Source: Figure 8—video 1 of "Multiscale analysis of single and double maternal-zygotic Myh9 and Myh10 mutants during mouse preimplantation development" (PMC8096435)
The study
The authors delete the genes for two non-muscle myosin II heavy chains, Myh9 and Myh10, singly or together, in mouse eggs and embryos, and film preimplantation development to test what actomyosin contractility does in it.

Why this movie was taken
It follows one mMyh9;mMyh10 embryo, which lacks the maternal copies of both genes but carries normal paternal copies. It is a single-panel, greyscale, label-free transmitted-light movie with no fluorescent marker. The embryo was recovered at E1.5 and cultured on the microscope; in this protocol imaging runs until wild-type controls have a stable blastocoel. The preimplantation embryo is encapsulated by the zona pellucida. Images every 30 min; the printed clock runs from -27.5 h to 22.0 h, with zero set at the time assigned to the end of the third wave of cleavages. Scale bar 20 µm. Many frames in the file are repeats.

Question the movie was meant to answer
How do the form, size and internal appearance of an embryo without maternal Myh9 and Myh10 change over this period?

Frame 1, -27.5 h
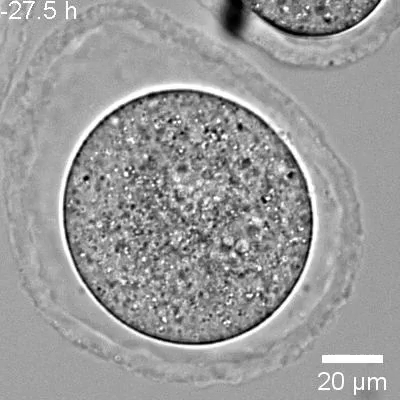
This is a mouse embryo recovered at E1.5, when a normal embryo usually has two blastomeres, yet it is a single, smooth, round cell about 80 µm across, roughly the size of a whole egg. No furrow or internal cell boundary crosses it in this plane, so the egg's volume has apparently not been partitioned. The cytoplasm is packed with fine granules, probably organelles and lipid droplets. Off-centre lie a few clear, round bodies, the plainest of them in a small granule-poor patch; these could be nucleolar bodies inside a nucleus, or vesicles, so the number of nuclei, ploidy and cell-cycle stage are unknown. The zona pellucida, the glycoprotein coat, stands well away from the cell, leaving a wide perivitelline space.

Normally, non-muscle myosin II pulls on cortical actin to close the cytokinetic ring, then drives compaction and helps sort cells into inner cell mass and trophectoderm, before the trophectoderm pumps fluid to form the blastocoel. The egg supplies the early heavy chains, so this embryo began without maternal Myh9 and Myh10 and must rely on later paternal expression or other myosins. Failed cytokinesis would explain the single cell, although a failure of fertilisation or cell-cycle arrest would look the same here. The experiment asks whether such a cell can still contract, divide or begin trophectoderm-like fluid pumping.

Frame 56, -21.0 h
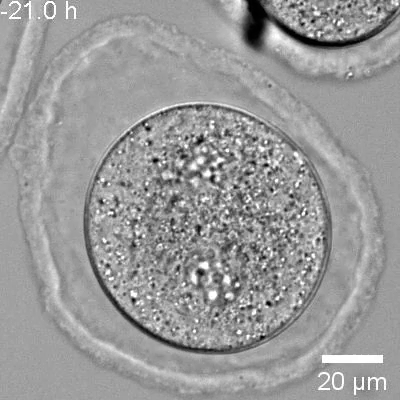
The cell enters and leaves mitosis but fails to divide. Two clusters of clear, round bodies, probably nucleolar precursor bodies inside two nuclei, are distinct by -26.5 h and gone by -24.5 h. In their place lies a granule-poor, faintly fibrous central zone, most likely a spindle excluding organelles. From -23.5 h, small clear bodies reappear in two groups near opposite ends of the cell, then coalesce into fewer, larger ones, as expected when daughter nuclei reform.

Between -23.0 and -22.5 h the slightly elongated cell has a shallow notch on one flank only, between the two groups; by -22.0 h it is round and undivided. The spindle probably still signalled to the cortex, but the furrow, short of myosin II, could not ingress and regressed within about half an hour.

Permanent cell-cycle arrest is now excluded. The starting pair of nuclei could reflect an earlier failed cleavage or delayed pronuclei.

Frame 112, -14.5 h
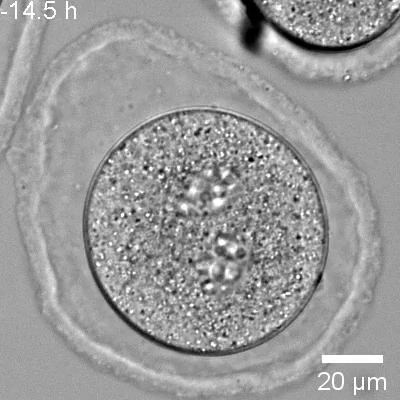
The cell spends this interval in interphase as one compartment with two nuclei, which enlarge and draw together. The two clusters of nucleolar bodies, about 40 µm apart at -21.0 h, close steadily to about 25 µm by -14.5 h, and their bodies become larger and clearer, with faint nuclear outlines around them. That fits daughter nuclei importing protein, decondensing chromatin and maturing their nucleolar precursors. The lower cluster looks two-lobed by the end, so it may be a lobed nucleus or two adjacent ones.

With no membrane between them, both nuclei can seek the same cell centre. In mouse zygotes, microtubules with dynein, together with actin, bring pronuclei inward; similar forces probably act here, so this movement apparently does not need maternal Myh9 or Myh10.

The cell stays round, about 80 µm across, with no new furrow or fluid-filled lumen. Shared cytoplasm should let both nuclei enter the next mitosis together, which remains to be seen.

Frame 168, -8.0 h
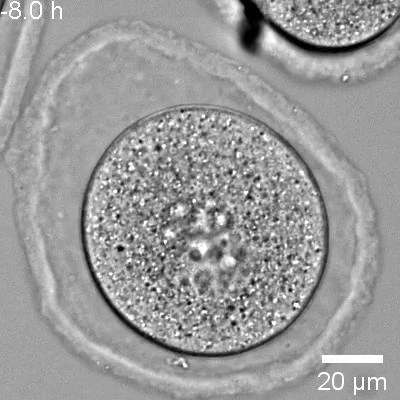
The two nuclei finish their approach, and the cell is still in one long interphase. Their centres, about 25 µm apart at -14.5 h, stay more than 20 µm apart until -11.5 h. By -10.5 h the nuclei abut, and by -9.0 h they form one central group about 15-18 µm between centres. A faint boundary between them at -8.0 h suggests apposition rather than fusion, though overlap in depth is possible. Nucleolar bodies persist throughout, so mitosis has not begun about 15 h after the nuclei reformed, which is plausible for the slow early cycles of mouse embryos.

The pair also turns through nearly half a turn, so that the two nuclei almost exchange places. A particle at the cell surface travels round the rim in the same direction, but only by about 75°, and it slows after -9.0 h while the nuclei keep turning. Rolling of the whole cell inside its roomy zona can therefore explain only part of the turn in this plane; the nuclei are probably also being reoriented inside the cytoplasm by the forces that centre them. Apposed nuclei could share one spindle at the next mitosis. The cell remains round and undivided, with no lumen.

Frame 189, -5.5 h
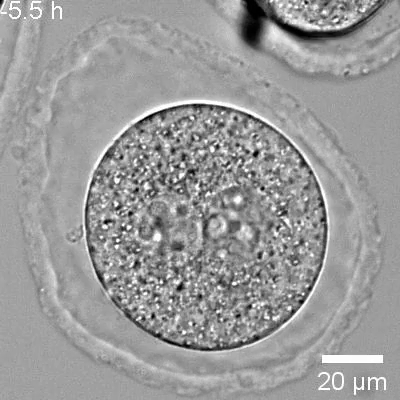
The cell remains in the same long interphase, now about 18 h after its nuclei reformed, and the two nuclei are clearly side by side rather than fused. Each is about 20 µm across, holds its own set of nucleolar bodies, and meets the other along a narrow boundary. Their centres lie about 20 µm apart, compared with roughly 15 µm at -8.0 h. This probably reflects less overlap in depth, perhaps with some swelling, so the earlier value probably overstated how close they were. A focus shift around -7.0 h also sharpens the outlines and gives some nucleolar bodies a ringed look, so I would not read that as nucleolar maturation.

The nuclear pair turns by about 90° or slightly more, while the surface particle moves some 75° around the rim in the same direction. Whole-cell rolling inside the loose zona therefore probably continues, perhaps with modest internal reorientation of the nuclei. The cell stays round and about 80 µm across, without a spindle, furrow or lumen.

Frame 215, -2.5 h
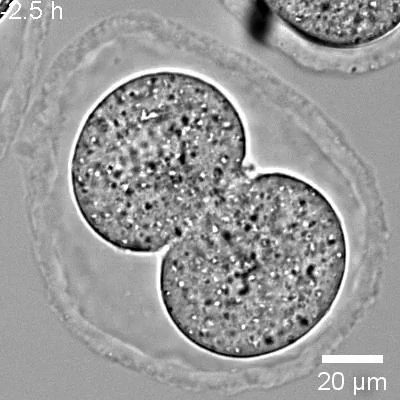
The cell enters mitosis again, and this time its furrow ingresses deeply, although division is not yet complete. Both nuclei are present at -4.0 h and gone by -3.5 h, replaced by a granule-poor, faintly fibrous central zone, probably the spindle. Their synchronous loss supports control by shared cytoplasm, after an interphase of about 19 h.

By -3.0 h the cell has elongated and furrowed on both flanks. The neck narrows from about 56 to 39 µm by -2.5 h, leaving two nearly equal lobes joined by continuous cytoplasm. One furrow suggests one division axis, consistent with a shared bipolar spindle, though a single plane cannot prove it. New daughter nuclei are not yet distinguishable.

At -22.5 h only one shallow notch formed and regressed. Myosin II made from the paternal alleles after zygotic genome activation could strengthen the furrow now, but it need not be the cause: in the same study, an embryo lacking the zygotic copies of both genes as well also failed one division as a single cell and then cleaved in two at its next mitosis, about 19 h later. Another myosin or a better-placed spindle could therefore suffice. Regression remains possible.

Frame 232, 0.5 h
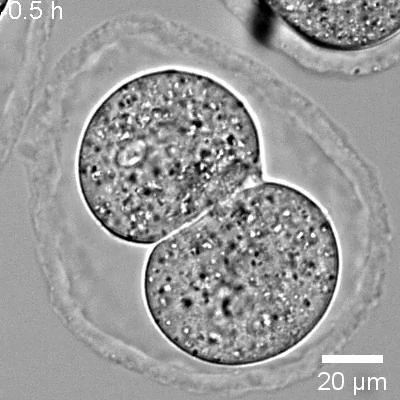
The furrow closes in this plane and the embryo takes on a two-cell form, about a day after its failed attempt. By -2.0 h on the printed clock a continuous boundary crosses the former neck, so the last ingression took under half an hour. It persists through -0.5 h, whereas the notch at -22.5 h was gone within half an hour. That does not prove the daughters are separate: a cytoplasmic bridge outside this plane could still connect them, and a furrow that lacks myosin II may be closed without being secured.

Their contact stays about 40 µm wide, with a small gap at one edge, so the daughters are touching without visible compaction. Cadherin adhesion probably holds them together. The blastomeres, about 60 and 63 µm across, are close to the size expected from halving the original 80 µm cell.

Clear patches appear in both blastomeres, and one becomes a ringed oval about 9 µm long. These could be reforming nuclei, but vesicles are possible. Zero on this clock marks the third cleavage wave, so by cell number the embryo lags well behind a normal eight-cell embryo.

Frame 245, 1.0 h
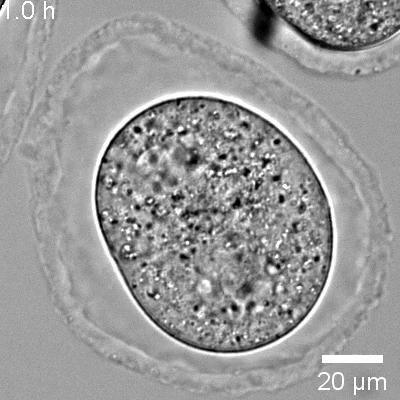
The two blastomeres merge back into one cell, so this second division also fails. The boundary between them, present since -2.0 h, is still continuous at 0.5 h on the printed clock, with contact about 40 µm wide. By 1.0 h it has vanished, leaving a single smooth oval about 88 by 73 µm. Only a slightly flattened flank recalls the cleft.

After about 2.5 h of apparent stability, collapse within 30 min suggests a bridge outside this plane was never severed and reopened. Weak myosin II probably left the furrow poorly anchored, and cortical tension then pulled the lobes together. Fusion of two fully separated cells is possible but cannot be distinguished here.

Clusters of clear bodies grow more distinct in both halves, probably two reforming nuclei, perhaps lobed or multiple. They lie just over 50 µm apart at 0.5 h and about 44 µm apart at 1.0 h, so the recoil carries them toward each other with the cytoplasm. Nuclear cycles thus continue without stable partitioning, which should raise ploidy.

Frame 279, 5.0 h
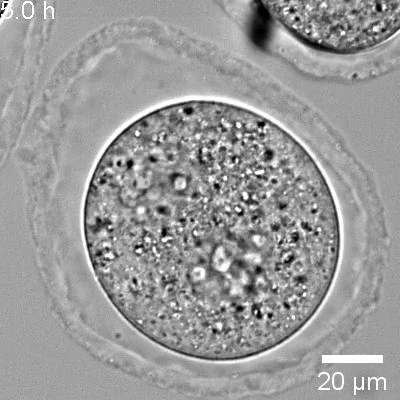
The cell finishes recoiling from its failed division and settles into another interphase as one undivided compartment. It is nearly round by 1.5 h and has no cleft afterwards, so tension in the remaining actin cortex, together with internal pressure, was probably enough to restore a sphere even though the division did not hold. Its outline then widens slightly, from about 80 to 84 µm; this could be mild swelling or flattening, or a change in focal plane.

The two groups of clear bodies move closer, from about 43 to 36 µm apart, mainly as the lower group shifts toward the cell centre. This resembles the gathering of nuclei after the first failure, and probably reflects the same cytoskeletal centring. The lower group gains several larger, clearer bodies across roughly 25 µm, consistent with maturing nucleolar precursors in lobed or multiple nuclei; nuclear envelopes are not resolved. In the upper group, grey bodies become bright and ringed by 4.0–5.0 h, but focus may explain some of that. No fluid-filled lumen is visible.

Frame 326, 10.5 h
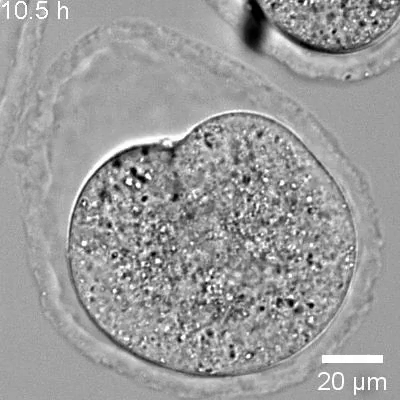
The cell enters its third recorded mitosis and attempts another furrow, which so far cuts in from one side only. Both groups of nucleolar bodies persist through 8.5 h and are gone by 9.0 h, when a broad, organelle-poor, faintly fibrous zone occupies the middle of the cell. By 10.0 h this is a compact striated band about 25 µm across close to the cell centre, probably a spindle. I cannot tell whether both chromosome sets share it.

At 10.5 h a shallow notch separates two lobes while the opposite flank stays smooth. As before, the spindle probably signals to the cortex but contractility is weak or uneven; the outcome is open.

Nuclear breakdown recurs after about 12.5 h, against about 21 h last time. Normal mouse embryos also have a long two-cell stage and then a shorter cycle, so the cycle timer probably runs on without stable cytokinesis.

The cell widens steadily through interphase, from 84 to about 88 µm by 8.5 h, making the focus explanation I offered earlier less likely; water uptake could explain this, though flattening remains possible. It then gains about 3 µm more as the nuclei break down, mostly along its short axis, so it also becomes rounder. That step looks like mitotic rounding, which in normal zygotes accompanies a rise in myosin-dependent cortical tension (PMC4725770), although a change of focus may contribute. No lumen is visible.

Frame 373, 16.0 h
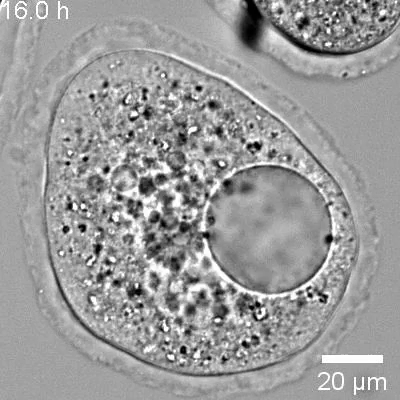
The cell abandons its third division and begins accumulating fluid inside itself, a blastocoel-like programme running without cell-cell junctions. Its one-sided furrow is gone by 11.0 h, leaving one round compartment. By 12.0 h a granule-poor patch with small clear bodies lies to one side of the cell centre, possibly a nucleus reforming as mitosis ends. A smooth, clear vacuole, absent at 12.0 h, appears near the cell centre at 12.5 h, under 20 µm wide, and is about 23 µm wide at 13.0 h, then 33, 38 and 42 µm at hourly steps, now close to one flank. If it is spherical, that is a roughly steady gain of about 10 pL/h. A nucleus is unlikely, given its size, speed of growth and lack of nucleolar bodies.

In normal trophectoderm, Na/K-ATPase and aquaporins move ions and water across the cells into the cavity (PMC3617173). Here similar transporters probably sit on internal membranes, and smaller clear vesicles beside the vacuole may feed it by fusion.

The cell widens from about 88 to over 100 µm, apparently gaining more than the vacuole's volume, which supports water uptake, although flattening may add to it. It now presses against the zona and takes its shape.

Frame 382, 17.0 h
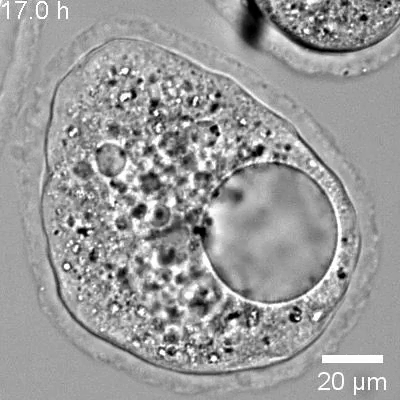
The cell keeps pumping fluid inward at about the same rate as before. The vacuole grows from about 42 to 45 µm across, which for a sphere means some 9-11 pL in an hour, matching the earlier 10 pL/h. It stays smooth and round, so the fluid is probably under enough pressure to keep its membrane taut, and a cytoplasmic rim about 7 µm thick still separates it from the cell surface.

Smaller vacuoles grow too. One in the opposite half widens from about 8 to 10 µm without touching the large one, and another clear compartment appears nearby. Fluid therefore probably enters several separate compartments; I see no definite fusion.

The cell lengthens by about 3 µm, into the remaining space at its narrow end, but widens by less than 2 µm across, so the zona now leaves it little room. Its smooth outline becomes gently wavy by 17.0 h, with a slight indentation on the flank facing away from the vacuole. This could be uneven cortical tension or contact with the zona. An elongated granule-poor patch sharpens beside the vacuole, but I cannot tell whether it is a spindle, a nucleus or neither.

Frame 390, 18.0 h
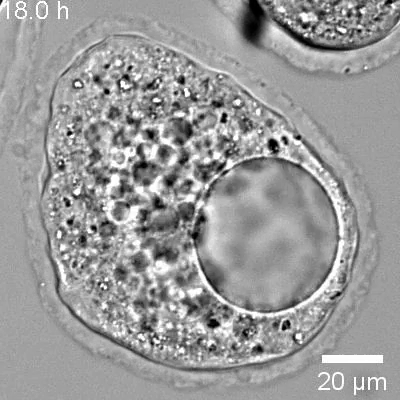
The cell goes on pumping fluid into its main vacuole, perhaps faster than before. The vacuole widens from about 45 to 49 µm, which for a near-sphere is some 15 pL in an hour against the earlier 9–10 pL. Errors of a micrometre make that acceleration uncertain. Fusion with a visible 10 µm vacuole would supply only about 0.5 pL, so transport across the membrane probably does most of the filling.

The cell's outline hardly expands, so the vacuole enlarges at the cytoplasm's expense in this plane: its inner face advances and the thin outer rim narrows from about 7 to 5.5 µm. Some of the fluid may be drawn from the cytoplasm, although growth in depth is possible.

The cortex opposite the vacuole becomes more kinked, perhaps slack or unevenly tensed against the zona. The small vacuole there reaches about 10 µm by 17.5 h, then fades, probably leaving focus. The elongated granule-poor patch now looks oval, slightly weakening the spindle reading, and no furrow forms.

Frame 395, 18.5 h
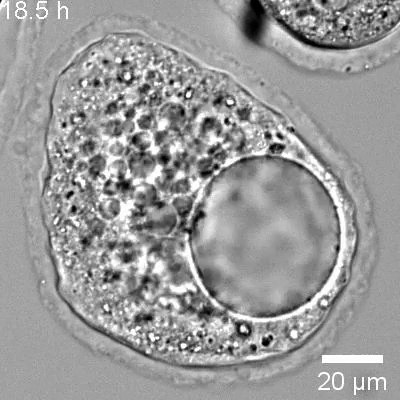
The cell keeps filling its main vacuole, and the faster pace suspected in the last note holds for a further half hour. The vacuole widens from about 49 to just under 52 µm on average, which for a near-sphere is some 8-10 pL in 30 min. Its inner and lower faces advance most, while the outer rim thins to about 5 µm and the cell outline barely moves. The fluid therefore still displaces or draws on cytoplasm in this plane, although unseen expansion in depth is possible. A larger membrane carrying more transporters could explain the speed-up, but this movie cannot test that.

The cytoplasm beside the vacuole now shows many packed round bodies, roughly 5–9 µm wide, probably small fluid compartments; a slight focus change may make them clearer. The oval patch among them has a smooth, curved edge about 11 µm across. That makes a membrane-bound vacuole or nucleus likelier than a spindle. I see no clear fusion with the main vacuole, and no furrow.

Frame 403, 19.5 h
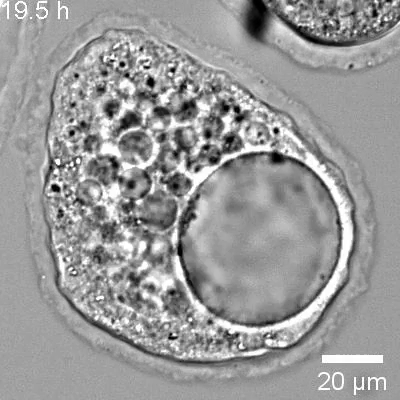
The cell continues to move fluid into its main vacuole, and the volume entering each hour keeps creeping up as the vacuole grows. The vacuole widens from just under 52 to 55–56 µm on average, which for a near-sphere is about 17–18 pL in an hour, split evenly between the two half-hours, against roughly 14 pL in the hour to 18.0 h. Its width meanwhile increases by a nearly constant 2 µm every half hour, as it has since about 17.0 h. A constant widening means a constant inflow per unit of membrane, so the pumping machinery is probably spread over the expanding membrane at a steady density rather than becoming more active. Its inner face advances about 4 µm and the cytoplasm below it thins, while the cell outline does not grow, so the vacuole still expands at the cytoplasm's expense in this plane.

Several smaller bodies also enlarge: two neighbours go from about 9 to 11 µm and 7–8 to 10 µm, shifting away as the vacuole advances. Each keeps its own boundary, suggesting separate filling, though focus or fusion with smaller neighbours could contribute. Some contain a dark internal body, so small nuclei among the vacuoles remain possible. No furrow forms.

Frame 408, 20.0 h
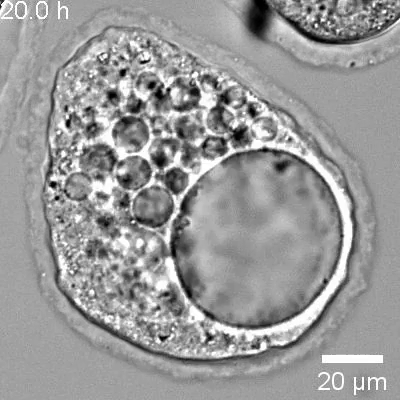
The cell keeps driving fluid into its main vacuole at about the recent pace or slightly above. The vacuole widens from about 55 to 57 µm, some 11 pL in 30 min for a near-sphere, though a 1 µm error is worth about 5 pL. Its inner face advances some 2.5 µm and the outer rim thins by about 1 µm while the cell outline barely changes, so cytoplasm still gives way in this plane.

Three neighbouring smaller bodies each gain about 1 µm, reaching 12–13 µm, and shift away from the vacuole. A thin layer of cytoplasm still separates the nearest from it, so separate filling remains likelier than fusion. Their clear, complete outlines favour vacuoles, and the dark spots inside two of them blur or move, weakening the small-nucleus reading; focus may contribute.

Below them, a curved boundary now partly encloses a patch of bright round bodies, possibly a large nucleus with nucleolar bodies. No furrow forms.

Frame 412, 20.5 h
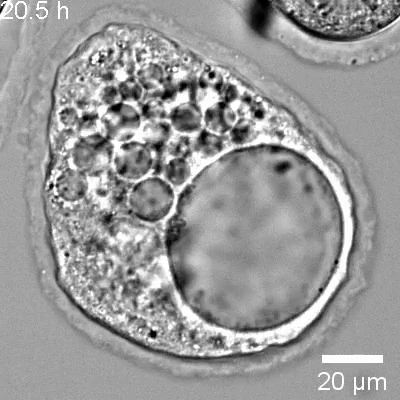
The cell keeps pumping fluid into its main vacuole at an unchanged pace. The vacuole widens from about 57 to 59 µm, roughly 10 pL in 30 min for a near-sphere and close to the last half hour's 11 pL. It lengthens more along the cell's flank than across it, while the outer rim holds near 4 µm and the cell outline barely moves, so cytoplasm is still giving way in this plane.

The smaller vacuoles shift 2–5 µm toward the cell's narrow end, probably pushed there by the main vacuole. The nearest grows from about 13 to 14 µm yet keeps a thin layer of cytoplasm between them, so I still see no fusion.

The bright bodies under the curved boundary blur and that boundary fades. This weakens my nucleus reading; focus could explain it, or nuclear breakdown, which would fit the roughly 12 h since the last mitosis, but no spindle or furrow is visible.

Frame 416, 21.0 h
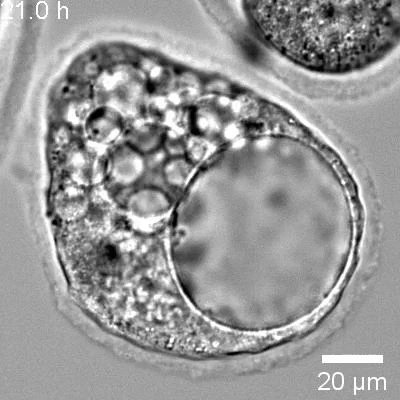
The cell keeps filling with fluid, and its smaller vacuoles now crowd together, with some possibly coalescing. The main vacuole averages about 62 µm, up from 59, but the contrast reversal at many edges indicates a focus change, so the implied gain of about 16 pL need not mean faster transport.

Beside it, several clear compartments sit in a smooth, granule-poor area roughly 20 by 30 µm, separated by thin, partly angular boundaries. Swelling vacuoles may be pressing together like bubbles in a foam, or starting to fuse; overlap in depth could look the same. The nearest vacuole, round at 20.5 h, now looks flattened and seems to touch the main one, but that vacuole's boundary remains unbroken, so I see no opening between them.

The narrow end pulls in by about 6 µm along with its zona, while the vacuole side bulges by about 3 µm. Internal pressure may be rounding the cell, although tilting or the shifting neighbour could contribute. Neither a spindle nor a furrow is visible, leaving the suggested nuclear breakdown unsupported.

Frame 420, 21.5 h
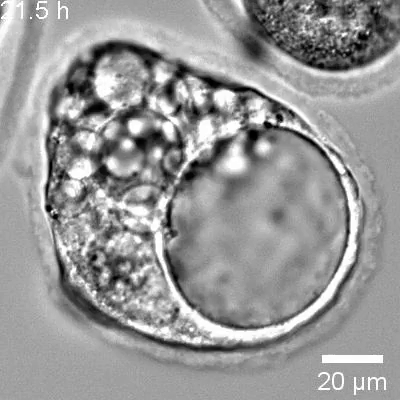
The cell probably keeps filling, but growth of its main vacuole slows or falls within measurement error. The average width is about 63 µm, up from 62; the vacuole lengthens by about 2 µm along the flank and hardly widens across it. The cell outline draws in by 2–3 µm on the sides nearest the vacuole and below it, so I see no net swelling, although a tilt or focus change could explain this.

The clear compartments beside the vacuole now appear to lie within one rounded outline, about 26 µm across, with a smooth, continuous curve along its upper side. Small vacuoles may have fused into a larger one, with others still inside it or overlapping in depth; a large nucleus with nucleolar bodies is also possible. This weakens my foam reading. A thin layer of cytoplasm still separates this group from the main vacuole, so the contact suggested at 21.0 h has not visibly become an opening. No furrow forms.

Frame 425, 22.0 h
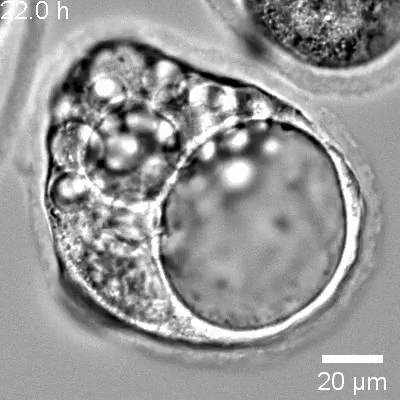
The cell keeps accumulating fluid to the end of the movie, and its smaller compartments probably coalesce into a second large vacuole. The rounded outline beside the main vacuole grows from about 26 to 30 µm and now has a continuous lower edge, taking in the place where a separate oval compartment lay at 21.5 h. Fusion fits this better than a large nucleus, although overlap in depth or focus could still contribute. A thin, unbroken wall of cytoplasm separates the two vacuoles, so they press together without joining.

The main vacuole averages about 65 µm, up from 63, so the slowdown in my last note was probably measurement error. The cell outline barely changes, and cytoplasm keeps giving way.

No furrow forms. After three failed divisions, the embryo ends as one cell with a probably intracellular substitute for a blastocoel: in this embryo, substantial fluid accumulation does not require stable division into several cells.

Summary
Myosin II normally closes the cytokinetic ring. In this embryo, which lacks maternal Myh9 and Myh10, nuclear cycles continue but no division holds. It starts as one cell about 80 µm wide. Mitosis around -24.5 h leaves only a shallow notch at -23.0 to -22.5 h, which regresses by -22.0 h, and the two nuclei then come to lie side by side. At -3.5 h both disappear together. A deep furrow follows, and two blastomeres appear distinct from -2.0 to 0.5 h but merge by 1.0 h. A third mitosis, with nuclei gone by 9.0 h, yields a one-sided notch at 10.5 h, gone by 11.0 h.

The cell swells, then fills with fluid. A vacuole absent at 12.0 h appears at 12.5 h and is about 23 µm wide at 13.0 h, 42 µm at 16.0 h and 65 µm at 22.0 h. Transport into internal compartments, resembling trophectoderm pumping, probably drives this. Smaller vacuoles also enlarge and probably coalesce, while the cytoplasm thins to a rim around the main vacuole's outer side.

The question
The movie answers this clearly for this embryo's visible form, but only partly for mechanism. The embryo begins and ends as one cell, with a transient two-cell form (-2.0 to 0.5 h; the deep furrow is shown at -2.5 h). It widens from about 80 µm at -27.5 h to over 100 µm by 16.0 h, going from round to zona-shaped, although flattening could exaggerate the growth; after about 17.0 h the outline stops expanding while the vacuole goes on growing. Granular cytoplasm gives way to one dominant vacuole and many smaller ones (16.0, 19.5 and 22.0 h). One embryo without a control cannot show that myosin loss causes each change, and one unlabelled plane cannot establish ploidy, trophectoderm fate or true volume. Paternal myosin may help the second furrow, but an embryo in this study lacking both maternal and zygotic copies also failed one division and then cleaved in two, so it is not required.

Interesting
1. The second division looks complete for about 2.5 h, then collapses within 30 min. An unsevered bridge probably reopened; I am moderately confident, since fusion is possible. A membrane label, 3D imaging and dye exchange between the blastomeres would distinguish these.

2. Nuclear breakdown recurs after about 21 h and then about 12.5 h, and the vacuole appears within 4 h of the third mitosis. In the two-cell embryo lacking all copies, however, fluid gathers between the cells about 5 h before its next nuclear breakdown. The fluid timer probably counts neither cells nor that mitosis. The intervals are firm to within about an hour; two embryos of different genotype make the inference tentative. Histone imaging with CDX2 staining, with and without a cell-cycle block, would test whether fluid onset follows elapsed time or nuclear cycles.

3. From about 16.5 to 20.5 h the main vacuole widens by a nearly constant 2 µm every half hour, so its volume gain for a near-sphere roughly doubles, from about 10 to over 20 pL/h, in step with its surface. Pumps may keep a constant density on the growing membrane. The cell itself had already widened by several micrometres before any lumen was visible, so water may enter the cytoplasm first. My confidence is low to moderate, because flattening and growth in depth are unmeasured. Volumetric imaging, ouabain treatment and localisation of Na/K-ATPase and aquaporins would test it.

